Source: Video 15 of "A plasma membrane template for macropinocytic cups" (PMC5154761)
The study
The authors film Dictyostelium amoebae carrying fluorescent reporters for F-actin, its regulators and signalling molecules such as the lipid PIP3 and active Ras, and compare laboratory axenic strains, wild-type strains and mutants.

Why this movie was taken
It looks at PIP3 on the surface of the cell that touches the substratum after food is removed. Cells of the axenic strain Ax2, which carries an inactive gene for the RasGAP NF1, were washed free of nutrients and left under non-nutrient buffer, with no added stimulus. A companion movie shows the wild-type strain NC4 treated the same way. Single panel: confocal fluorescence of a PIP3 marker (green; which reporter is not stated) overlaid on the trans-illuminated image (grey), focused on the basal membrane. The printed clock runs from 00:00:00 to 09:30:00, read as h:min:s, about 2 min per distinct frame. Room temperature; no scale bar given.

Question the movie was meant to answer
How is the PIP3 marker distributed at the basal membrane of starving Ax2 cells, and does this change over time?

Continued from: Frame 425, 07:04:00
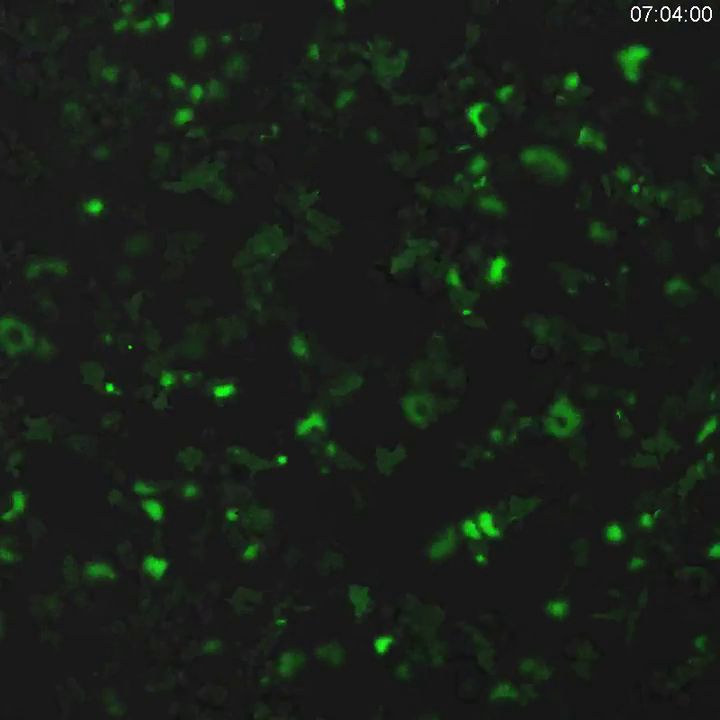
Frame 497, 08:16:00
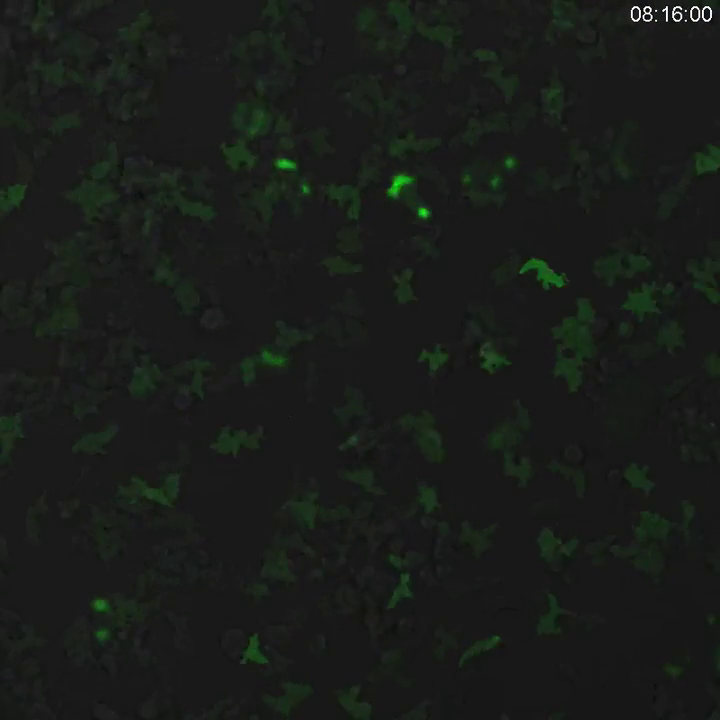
The starving population has now largely shut down its large basal PIP3 domains. They were already sparse by 07:16, roughly a sixth of their four-hour number, halve again by about 07:40, and only a handful remain at 08:16. Flat, jagged cells with nearly even marker now dominate, so most cells still contain reporter and touch the substratum but recruit little of it to the membrane. The few remaining domains are near full strength, so each cell probably triggers Ras and PI3-kinase less often rather than more weakly. Developmental downregulation of the feeding machinery is a likely cause, though falling reporter levels could contribute.

The cells now pulse together. About every 7.5 minutes the basal area carrying even marker shrinks and recovers, by nearly twofold at 07:43 to 07:48, with many cells narrower and dimmer at the low points and broad and jagged at the high points. This nearly synchronous cycle fits relayed cAMP pulses that make cells periodically loosen and re-spread on the substratum (PMC3547869), although cAMP itself is not reported here. A shared cue is therefore probably acting while the cells still look scattered.

The surviving domains are mostly small. At 08:16 one dim cell apparently carries bright PIP3 patches at opposite ends, and another has several spots around its margin, suggesting confined, pseudopod-like activity instead of broad waves; overlying neighbours are possible. Short rows of cells at 07:16 disperse, and no stream forms.

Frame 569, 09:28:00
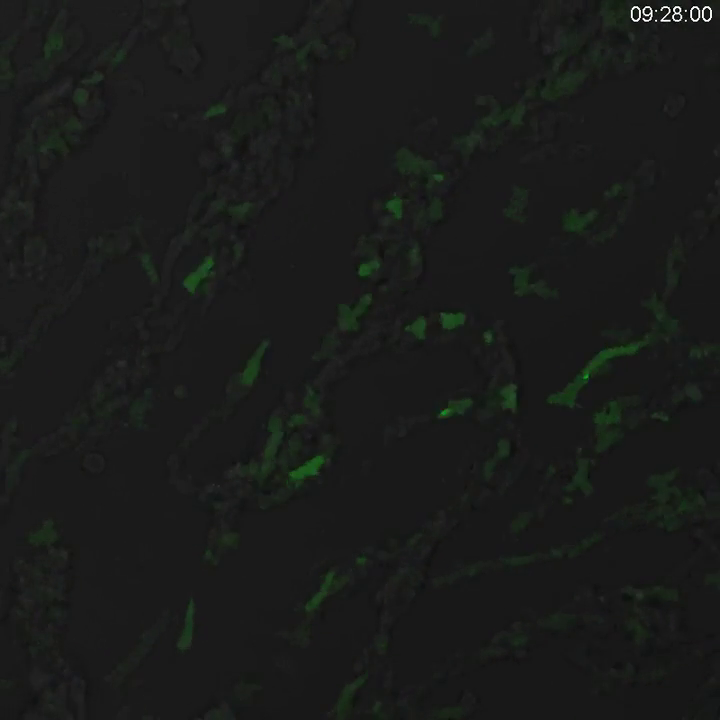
The starving amoebae have switched from solitary life to aggregation: by 09:28 they form streams, with elongated cells packed into roughly parallel, sometimes curving bands and cleared ground between. Cells are mostly scattered and jagged at 08:52. Many are long and aligned in part of the field by 08:56 and again at 09:04, but jagged, less ordered shapes return in between and near 09:16; continuous streams and strong common alignment are obvious only by 09:28. Bursts of movement keep recurring every 7 to 8 minutes until about 09:17, so the cells probably orient and advance with each pulse before streams hold them in line. In other Dictyostelium work, relayed cAMP waves orient cells and adhesion helps hold them together; that is the likely cause here, although I cannot see cAMP or tell which way the streams move.

Large PIP3 domains faded first. A few bright patches survive at 08:28, but broad crescents and rings are essentially gone by 08:52, so their loss precedes streaming. Streaming cells mostly carry even marker, with tiny bright spots, one near the end of an elongated cell. These suggest brief, confined PIP3 production, perhaps at pseudopods or contacts. Many stream cells are very dim, probably from low reporter expression or reduced substratum contact.

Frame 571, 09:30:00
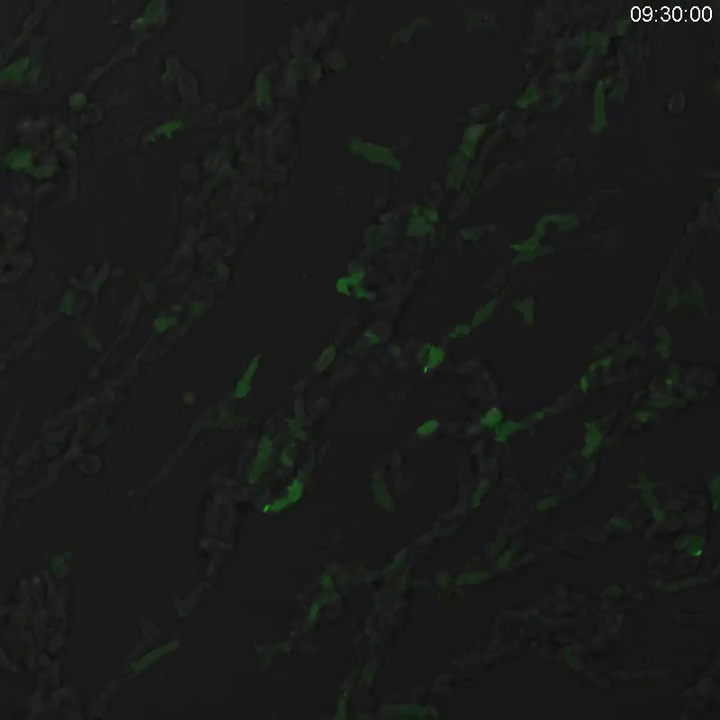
The aggregating amoebae now show which way they travel: several bright cells in and beside different streams move the same way along the stream axis over these two minutes. I said earlier that direction could not be read; these cells give at least a local one, probably up a relayed cAMP gradient toward a centre outside the field.

PIP3 is confined to tiny spots that change within a minute. In a few cells I can probably follow, the spot lies at the leading tip, and one cell still advances after losing it. This suggests brief Ras and PI3-kinase firing in pseudopods. The long cell with a mid-length spot at 09:28 resolves into two cells in line by 09:29, so that spot may have been the follower's front touching its leader's rear.

By 09:30 some previously separate cells form head-to-tail strands. Broad PIP3 domains do not return, so starving Ax2 cells keep large basal domains for hours, then lose them before streaming.

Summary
Dictyostelium amoebae make PIP3 where active Ras stimulates PI3-kinase and remove it with phosphatases such as PTEN, so a bright basal area probably marks a signalling domain. At 00:00 the freshly starved Ax2 cells were scattered, with nearly even marker except in one giant cell. Domains became noticeable by 48 to 72 minutes, rose steeply from about 01:20 to 02:00, and climbed slowly to a broad maximum near 03:40 to 04:20, when strong marker covered about 7% of the field. They took the form of compact patches, crescents, horseshoes and occasional rings. Some travelled convex side first for several minutes while others could not be followed, which fits self-renewing fronts driven by excitable signalling, although wave travel and cell migration could not be separated. Domains began to decline at about 05:00, paused, then fell steeply from 06:30; by 07:16 about a sixth remained, by 08:16 a handful, and by 08:52 almost none. The survivors stayed bright. From about 06:27 the cells also pulsed together, their basal marker area shrinking and recovering every 7 to 8 minutes, probably in response to relayed cAMP. Cells aligned in bouts from 08:56 and streamed by 09:28, with PIP3 confined to small transient spots.

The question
The starving Ax2 cells gather the PIP3 marker into large basal domains, and this pattern changes strongly with time. The marker is nearly even at 00:00, forms abundant patches, crescents and rings at 02:44, 04:02 and 05:52, and at 09:30 is mostly even again in streaming cells, with only tiny spots. Wild-type NC4 cells in the companion movie show specks and thin lines, often along cell edges, but no rise of broad domains: strong marker never exceeds about 0.4% of the field in the frames sampled. They too form streams by about 09:38, so large basal domains are not needed for aggregation. The movie answers the descriptive question clearly at the population level. It answers only partly how single domains behave, because most cannot be followed between frames, and fan-shaped cells, waves and cup bases look alike without actin or membrane labels. The contrast fits loss of NF1, but axenic strains such as Ax2 carry further mutations (PMC4374526), so an NF1 knockout in NC4 would be the direct test.

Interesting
1. Basal PIP3 domains become common only after about an hour of starvation. Small bright dots, perhaps macropinosomes, fall from about 50 to fewer than 10 per field by 45 minutes, before the domains rise. Starvation is known to reduce macropinocytosis (PMC10056890), so signalling might move from cups elsewhere on the cell to the basal membrane. Confidence in the delay is fairly high, but low in the cause, since debris, focus or flattening could contribute. Three-dimensional imaging with dextran uptake and a membrane control would test it.

2. Large domains decline as shared pulsing emerges, and are almost gone before streams form, while the last ones remain bright. Development may make firing rarer rather than weaker, perhaps clearing the membrane for chemotaxis. The 7 to 8 minute pulses match known collective oscillations of substratum contact (PMC3547869). Confidence in the order is high, moderate in the mechanism, because the decline starts more than an hour before pulsing is detectable. Tracking Ras and PIP3 in single cells with a cAMP reporter, cAMP pulses or aggregation mutants would test it.

3. One probable giant cell carried a PIP3 zone about six to eight times the typical area. From 04:14 to 04:28 it changed from patch to bar to oval with little change in area, then shrank to about half at 04:29 and again at 04:40. A limiting component or the size of the membrane may set the total active area. Confidence is moderate for the first 14 minutes and low later, when its identity is uncertain. Electrofused cells of known size, imaged every few seconds with actin and membrane labels, would test it.

